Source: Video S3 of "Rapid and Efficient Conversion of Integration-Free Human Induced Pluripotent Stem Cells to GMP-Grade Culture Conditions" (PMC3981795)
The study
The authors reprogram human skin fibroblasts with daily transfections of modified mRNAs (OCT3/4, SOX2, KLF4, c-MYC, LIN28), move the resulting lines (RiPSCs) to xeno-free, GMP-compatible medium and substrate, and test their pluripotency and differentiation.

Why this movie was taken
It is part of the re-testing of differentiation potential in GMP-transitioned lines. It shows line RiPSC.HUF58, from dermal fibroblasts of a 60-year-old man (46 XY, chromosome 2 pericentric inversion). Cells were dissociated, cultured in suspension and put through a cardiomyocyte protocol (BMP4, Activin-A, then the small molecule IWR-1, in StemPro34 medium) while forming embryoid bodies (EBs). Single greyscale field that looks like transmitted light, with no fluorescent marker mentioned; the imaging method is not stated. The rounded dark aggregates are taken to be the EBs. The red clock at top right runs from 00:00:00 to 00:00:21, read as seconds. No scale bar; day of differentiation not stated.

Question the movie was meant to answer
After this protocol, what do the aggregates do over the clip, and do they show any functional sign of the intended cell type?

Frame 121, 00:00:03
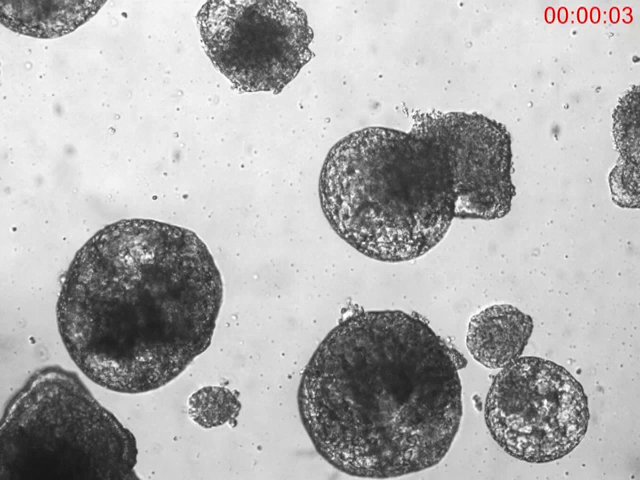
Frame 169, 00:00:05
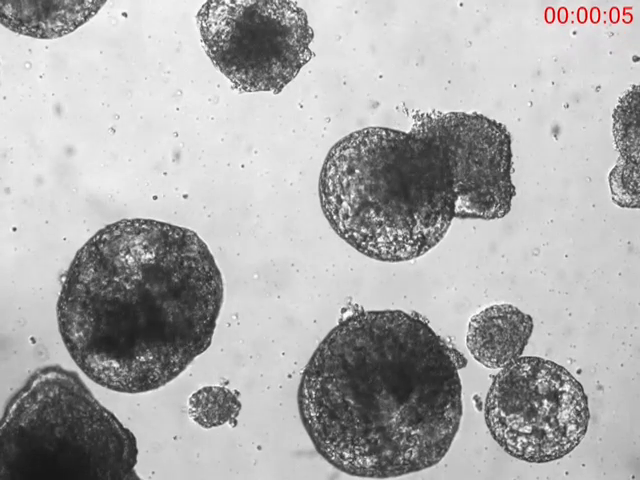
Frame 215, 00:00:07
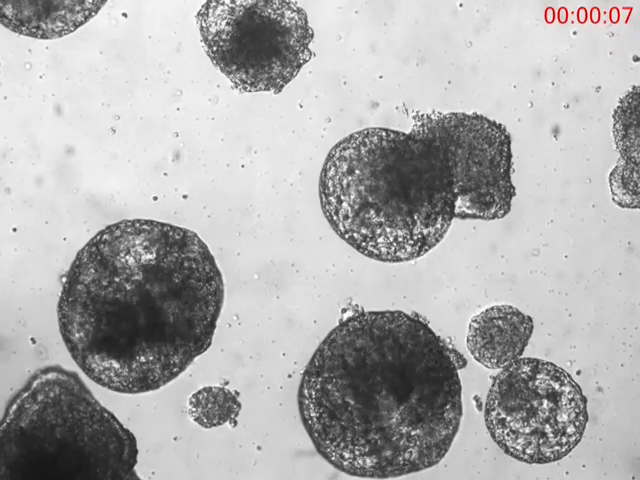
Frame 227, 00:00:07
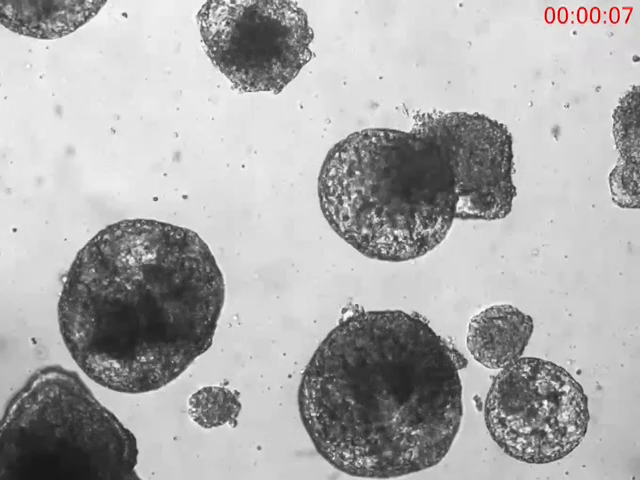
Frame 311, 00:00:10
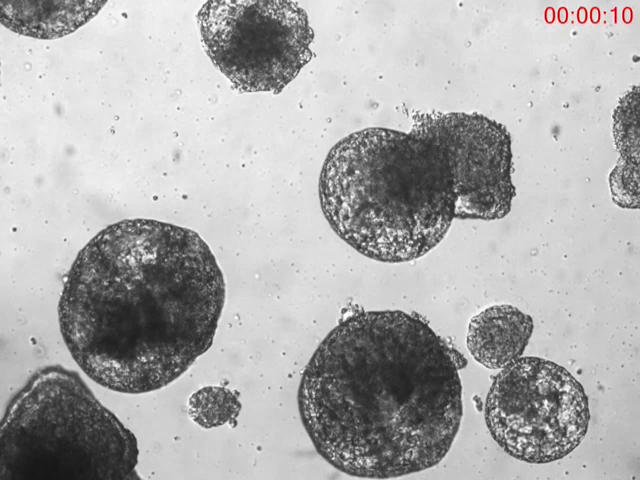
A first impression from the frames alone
A beating body creeps in one direction, apparently in steps that fall around its own beats. In the close-ups both flanks of the large body shift toward the fused pair by about 3% of its width over the clip. Its width hardly changes, and the tiny cluster stays in place, so this is neither swelling nor stage drift. By eye the position is almost flat early on, then advances between the frames on either side of the beats near 5, 7, 11, 15 and 19 s. Spring-back alone would return the body to its starting point. Inference: asymmetric contraction with uneven friction on the dish, or fast shortening and slower relaxation, may ratchet the body along, so the muscle moves its own aggregate. Known physics: reciprocal motion in viscous fluid gives no net travel, so a ratchet would need asymmetric contact, friction or shape change. Slow convection is the main rival.

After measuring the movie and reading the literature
A beating cell ball shuffles forward with beats
One ball of tissue containing heart muscle moves about 3% of its width across the dish in 22 seconds, and over half of that comes as small forward steps at five of its six beats, but a neighbour with no clear beat of its own drifts the same way and most other beating balls do not step forward, so what drives the steps is untested.

The mechanism cannot be settled here: blocking the beats, changing the dish surface and measuring tilt or flow would be needed, and the comparisons available speak against a general effect. What is solid is narrower.

One large body travels. Tracked below one pixel it moves 5.7 px to the right, about 3.4% of its width, while the tiny cluster moves 0.3 px. All sides move together and the width changes by under 1%, so this is mainly translation, neither swelling nor stage drift.

It travels in steps at its beats. Its strain pulses mark six beats, one more than the reader listed. At 4 of 6 beats it advances more than in any beat-free window, and at 5 of 6 more than the mean plus two standard deviations. Against seven non-overlapping beat-free windows, p = 0.0012; shuffled beat times give a weaker 0.04. A line with steps beats a line, a smooth curve, or drift with decaying overshoots of 1-20 s. Including the neighbour's track leaves steps at 5 of 6 beats and none at the first. Simulated compression produced no comparable steps, though the real file has worse blurred moments.

Now the evidence against a muscle-driven crawl. The lower-left neighbour drifts 3.9 px the same way without a clear beat of its own, and all tracked bodies lean to the right. Its motion is not perfectly smooth at these beats either. In the same movie only 1 or 2 of 5 beating bodies step forward: this one and possibly the fused pair. In S2, 0 of 8 bodies repeat the pattern; 6 jump one way and creep back the other. One that looked stepwise failed the timed test. Attached tissue in S1 stays put.

My preferred reading, inferred, is that a shared weak push moves the bodies and each contraction lets this one slip and re-seat; brief turning at beats fits. A true ratchet remains possible, because a beat after only 2.0 s gave as large a step as those after about 3.8 s. Debris gave no common flow to explain the push.

The paper reports beating only; the text passages and Figures 3, 4, 5 and S3 contain no motion analysis. Engineered muscle walkers with unequal legs are the nearest opened work. What is left is one unscaffolded body, six beats, cause unknown.

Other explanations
1. True ratchet: the beat alone makes net travel. For: step size does not scale with waiting time; recoil then rebound past the start. Against: BL drifts without clear beats; 3 of 5 S3 beating bodies and 8 of 8 S2 bodies do not show it. About 25%.
2. Drift plus a post-beat overshoot that later decays. Tested in a check: six free amplitudes with decay times 1-20 s reach BIC -883 to -1016, always worse than steps at -1056, and improve as the decay gets slower, i.e. more step-like. For: A minus 1.5 x BL does rise and partly sink after beats, and jump-and-return is the usual S2 pattern. A very slow or partial return cannot be excluded. About 15%.
3. Compression holding drift back until a beat. Against: simulated smooth drift with returning beats gave false steps within 0.12 px; planted 0.55 px steps came back as 0.41-0.64; refreshes away from beats gave no clear forward step (largest +0.09 px after detrending). But simulations did not reach the real worst blur (44-58 against 75), and settings are guesses. About 5%.
4. Stage drift, swelling or focus. Against: tiny cluster still to 0.28 px in x; four sides translate; width change under 1%. Excluded as the main cause.
5. Push from BL, very close at lower left. BL has strain and y pulses at two of A's beats (10.9 and 14.8 s), so coupling is possible; it may supply the bias. Steps remain at 5 of 6 beats after including BL's track. About 5% as sole cause.
6. Smooth change of speed: quadratic and cubic paths fit far worse, BIC -813 and -836.

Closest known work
Nearest opened: PMC9417571 (part read), engineered muscle walkers whose unequal legs give net travel. Same: contraction plus asymmetric contact moves the body. Differs: designed skeleton and optical stimulation. Left as new: beat-timed stepping in one unscaffolded, spontaneously beating EB, cause untested.
PMC6895104 (part read): image correlation in moving cardiomyocyte tissue lacking a still reference. Passages read report no net travel of an aggregate.
PMC5618030 (part read): organoid beating by moving-pixel fraction; rate, not travel.
PMC8633008 (part read): marker trajectories in beating EBs for frequency and contractility; no net step per beat in passages read.
PMC7765260 (not opened, listing): one-armed microswimmer needs anisotropic friction to propel; related physics only.

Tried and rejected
Stage drift and swelling rejected as main cause. Compression judged unlikely; gentle settings first, then harsher with planted steps. Debris as flow tracers: mixed directions, some matches doubtful, weak. S2 E12 looked stepwise by eye; timed test failed (p = 0.33) and equal-step share is 10%. Fused pair in S3: x steps 0.40, 0.03, 0.37 and 0.52, 0.17, 0.52 px with little creep, but three beats and net travel near 1 px or less. B, C and top: steps along their net direction are -0.03, -0.47, -0.18 px, against generality. My earlier wording that most S2 bodies step backward was too simple: along net travel, four step forward then creep back (E4 hardly creeps), three do the reverse. S2 fits used one shared list of beat times, so some pulses may be passive contact. Ten searches found no report of beat-timed stepping of an EB; the search covers titles and abstracts.

